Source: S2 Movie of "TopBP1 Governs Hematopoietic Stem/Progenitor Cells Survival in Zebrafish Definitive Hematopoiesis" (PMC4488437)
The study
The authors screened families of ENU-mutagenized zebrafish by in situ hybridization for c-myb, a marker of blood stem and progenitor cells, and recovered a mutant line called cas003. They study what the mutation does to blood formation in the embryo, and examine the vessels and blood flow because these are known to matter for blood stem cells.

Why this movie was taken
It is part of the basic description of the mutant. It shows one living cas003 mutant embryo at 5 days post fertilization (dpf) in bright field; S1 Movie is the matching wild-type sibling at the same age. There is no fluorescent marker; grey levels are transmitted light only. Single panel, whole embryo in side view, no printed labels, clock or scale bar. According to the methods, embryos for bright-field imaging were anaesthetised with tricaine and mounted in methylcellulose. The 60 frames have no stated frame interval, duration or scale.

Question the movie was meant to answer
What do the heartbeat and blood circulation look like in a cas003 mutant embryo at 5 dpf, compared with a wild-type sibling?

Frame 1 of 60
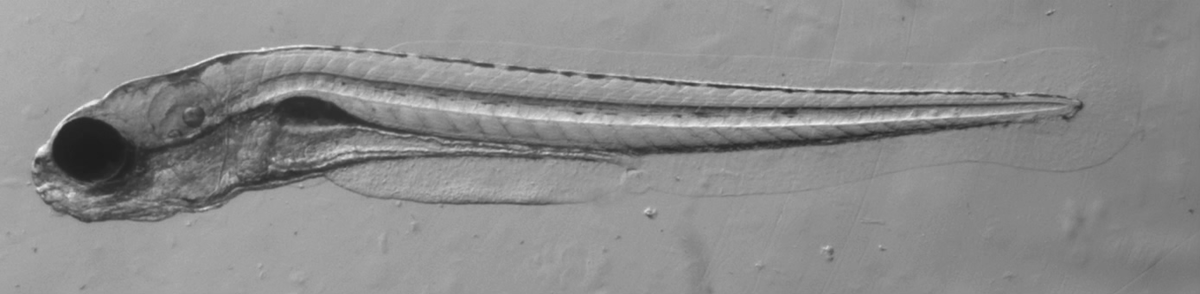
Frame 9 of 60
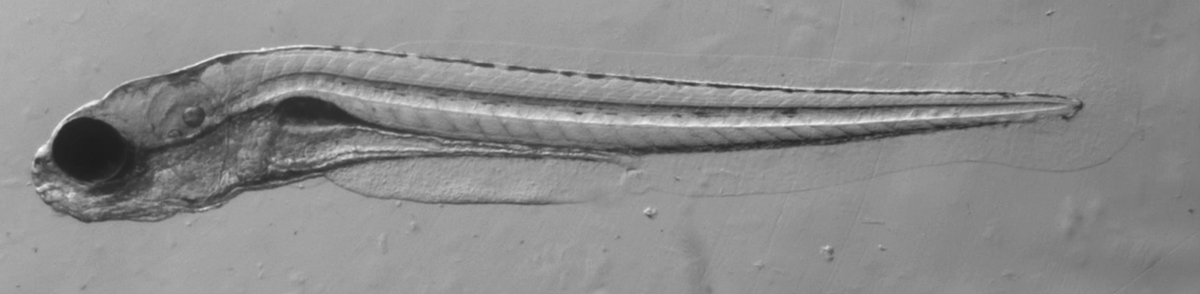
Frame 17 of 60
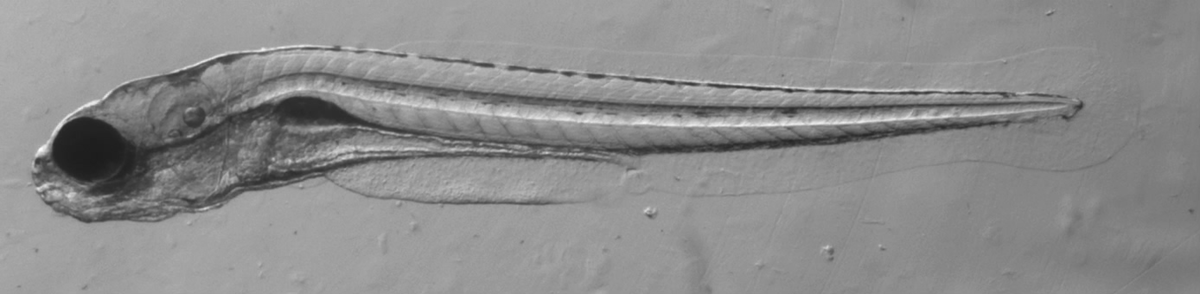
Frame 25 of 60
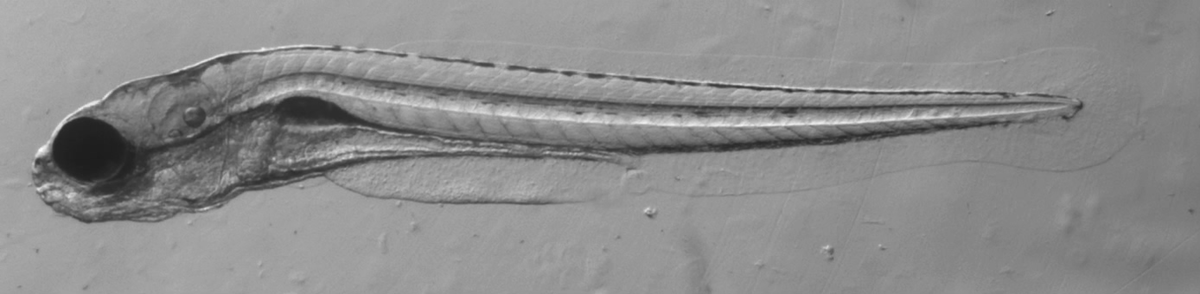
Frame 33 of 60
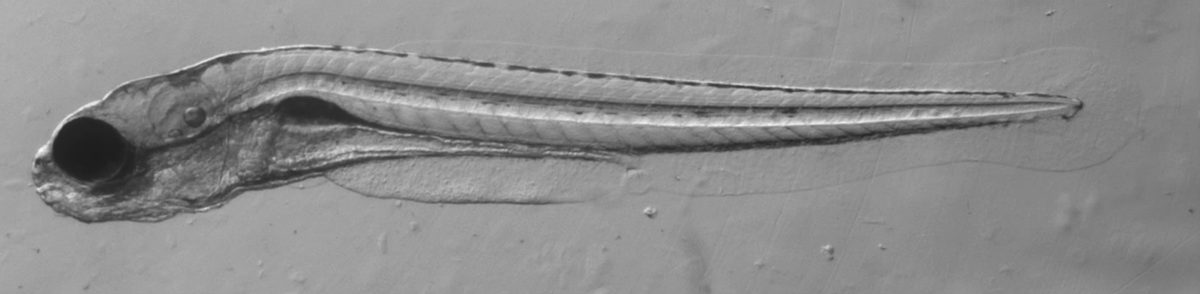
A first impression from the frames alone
Growth deficit is selective: late-growing organs lag while the axis and muscle look well built. The eye is roughly a fifth narrower than in the sibling, the gut is thin and less folded, and the swim bladder has no gas bubble, yet the notochord and chevron muscle blocks look regular. Eye margin and gut lining keep proliferating late, whereas much of the axis is built early. This pattern would fit a mutation limiting cells that must divide often after maternal product runs out, for example in DNA replication, DNA repair or ribosome production, with expanding blood stem cells as another vulnerable population. That would make the blood defect part of a shared proliferative problem. General delay or failure to reach the surface to fill the bladder could also contribute.

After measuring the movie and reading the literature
Mutant fish's eye is small by day five
In both live-imaged blood-mutant zebrafish larvae shown in the paper, one in the movie and one in a figure, the eye is about a fifth smaller than a normal sibling's, while only one of the two lacks an obvious swim-bladder gas bubble and the gut in the movie is not clearly thin; the cause of the small eye was not tested.

What could not be tested comes first: no file shows dying or dividing cells in the retina, so why the eye is small is inference. 

The reader saw a larva with a small eye, a thin, smooth gut and an empty swim bladder on a well-built axis, and proposed that late-dividing tissues share one defect with the blood.

The eye is truly small, in 2 of 2 bright-field mutants. In the movie its height is 0.77-0.81 of the sibling's across three thresholds; its width is less secure, because dark tissue behind it merges. Body length, ear position and trunk depth nearly match, so general smallness or magnification is unlikely. In Fig 1A' a mutant with the same printed body length has an eye about 0.75 as wide and 0.80 as high. All five stained lateral pairs lean the same way, more mildly and only by hand reading.

The other two organs do not carry the claim. The bladder lacks an obvious bubble in the movie but is inflated in Fig 1A': 1 of 2. Three of three closely viewed stained siblings, and none of three mutants, show a bladder-like space, so reduced inflation remains possible. Gut depth is about equal, and texture is lower in front but higher behind. A deficit across 'late-growing organs' is thus narrowed to the eye.

The paper supplies most of the explanation. cas003 is a nonsense mutation in topbp1, a replication-stress factor with maternal and head-strong transcript. The Discussion calls it essential in proliferative tissues, reports DNA damage and apoptosis in cranial and neural-tube tissue, and mentions smaller head and eyes in some mutants after 6 dpf. The reader's guess at DNA replication or repair is right in kind. But blood progenitors still divide normally at 3.5 dpf and die more often, and p53 loss partly restores c-myb: survival is limiting, not division. Partial rescue by lmo2-driven topbp1 (text) suggests a cause within the blood lineage or its vessels, not one secondary to poor growth.

The elys mutant flotte lotte shows the same logic. What remains is a small correction: the text checks dpf morphology normal, while its own figure and movie show a smaller eye. Some delay, or chance among few larvae, is not excluded; eye size and retinal cell death in genotyped siblings at 3-5 dpf, with and without p53, would settle it.

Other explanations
1. General developmental delay, about 15% for the eye. For: no bubble in the movie; some stained mutants keep a large yolk. Against: body length, ear position and trunk depth match, yolk in the movie looks used up, Fig 1A' has a small eye with an inflated bladder. No younger wild-type series was available to test it. 
2. Individual variation or chosen larvae, about 15%. For: few larvae, mixed TU/WIK background, authors saw no difference. Against: same direction in 2 of 2 bright-field and 5 of 5 stained pairs. 
3. Magnification, tilt, focus or threshold artefact, about 5%. For: no scale bar; brightness differs. Against: body landmarks match to about 1%; height ratio holds over three thresholds. 
4. A linked ENU mutation affecting the eye, about 5%, untested; the rescues viewed score blood only. 
For the bladder alone: failure to surface or stage variation is more likely than a growth defect (about 65%). First inflation needs surfacing to gulp air (abstract only, PMC10281257). Against: 3 of 3 sibling stained panels looked at closely (C, D, E) show a bladder-like space or stain and 0 of 3 mutant panels (C', D', E') do, so lower inflation in mutants is possible but uncounted.

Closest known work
Nearest: PMC4488437 (source, opened): same mutant and mechanism, small head and eyes stated but dated after 6 dpf. Left as new: only that the eye is already small at 5 dpf in the 2 bright-field mutants shown. 
PMC2570612 (elys/flotte lotte; opened, passages read): same pattern - maternal product carries the mutant to larval stages, then small eyes, tectal degeneration and an unfolded gut, p53-dependent retinal death, sensitivity to replication stress; differs in gene and in clear gut loss, which this movie lacks. 
PMC10362509 (mcm10; opened, passages read): replication factor, blood stem-cell defect, maternal RNA raised as cover; defect at emergence, no eye result in the passages found. 
PMC8492694 (sart3; opened by keyword only, no match): p53-linked blood-progenitor loss (abstract). 
PMC6543929 (tubgcp3; abstract only): small eye from cell-cycle arrest. PMC10281257 (swim bladder; abstract only).

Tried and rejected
Bounding-box width and ellipse long axis: unreliable, dark tissue behind the mutant eye merges. Thin gut: rejected by depth profiles. Smoother gut: not secure, sign changes along the gut. Bladder as evidence of growth failure: weakened by the inflated bladder in Fig 1A'. First eye-fit script gave no output, replaced by a check. Frames as replicates: rejected. Stained-pair ratios: about 0.82-0.95, but panel E' alone read 0.82 in one crop and about 0.94 in another, so only their direction is used. Dorsal pair G/G' was not measured.

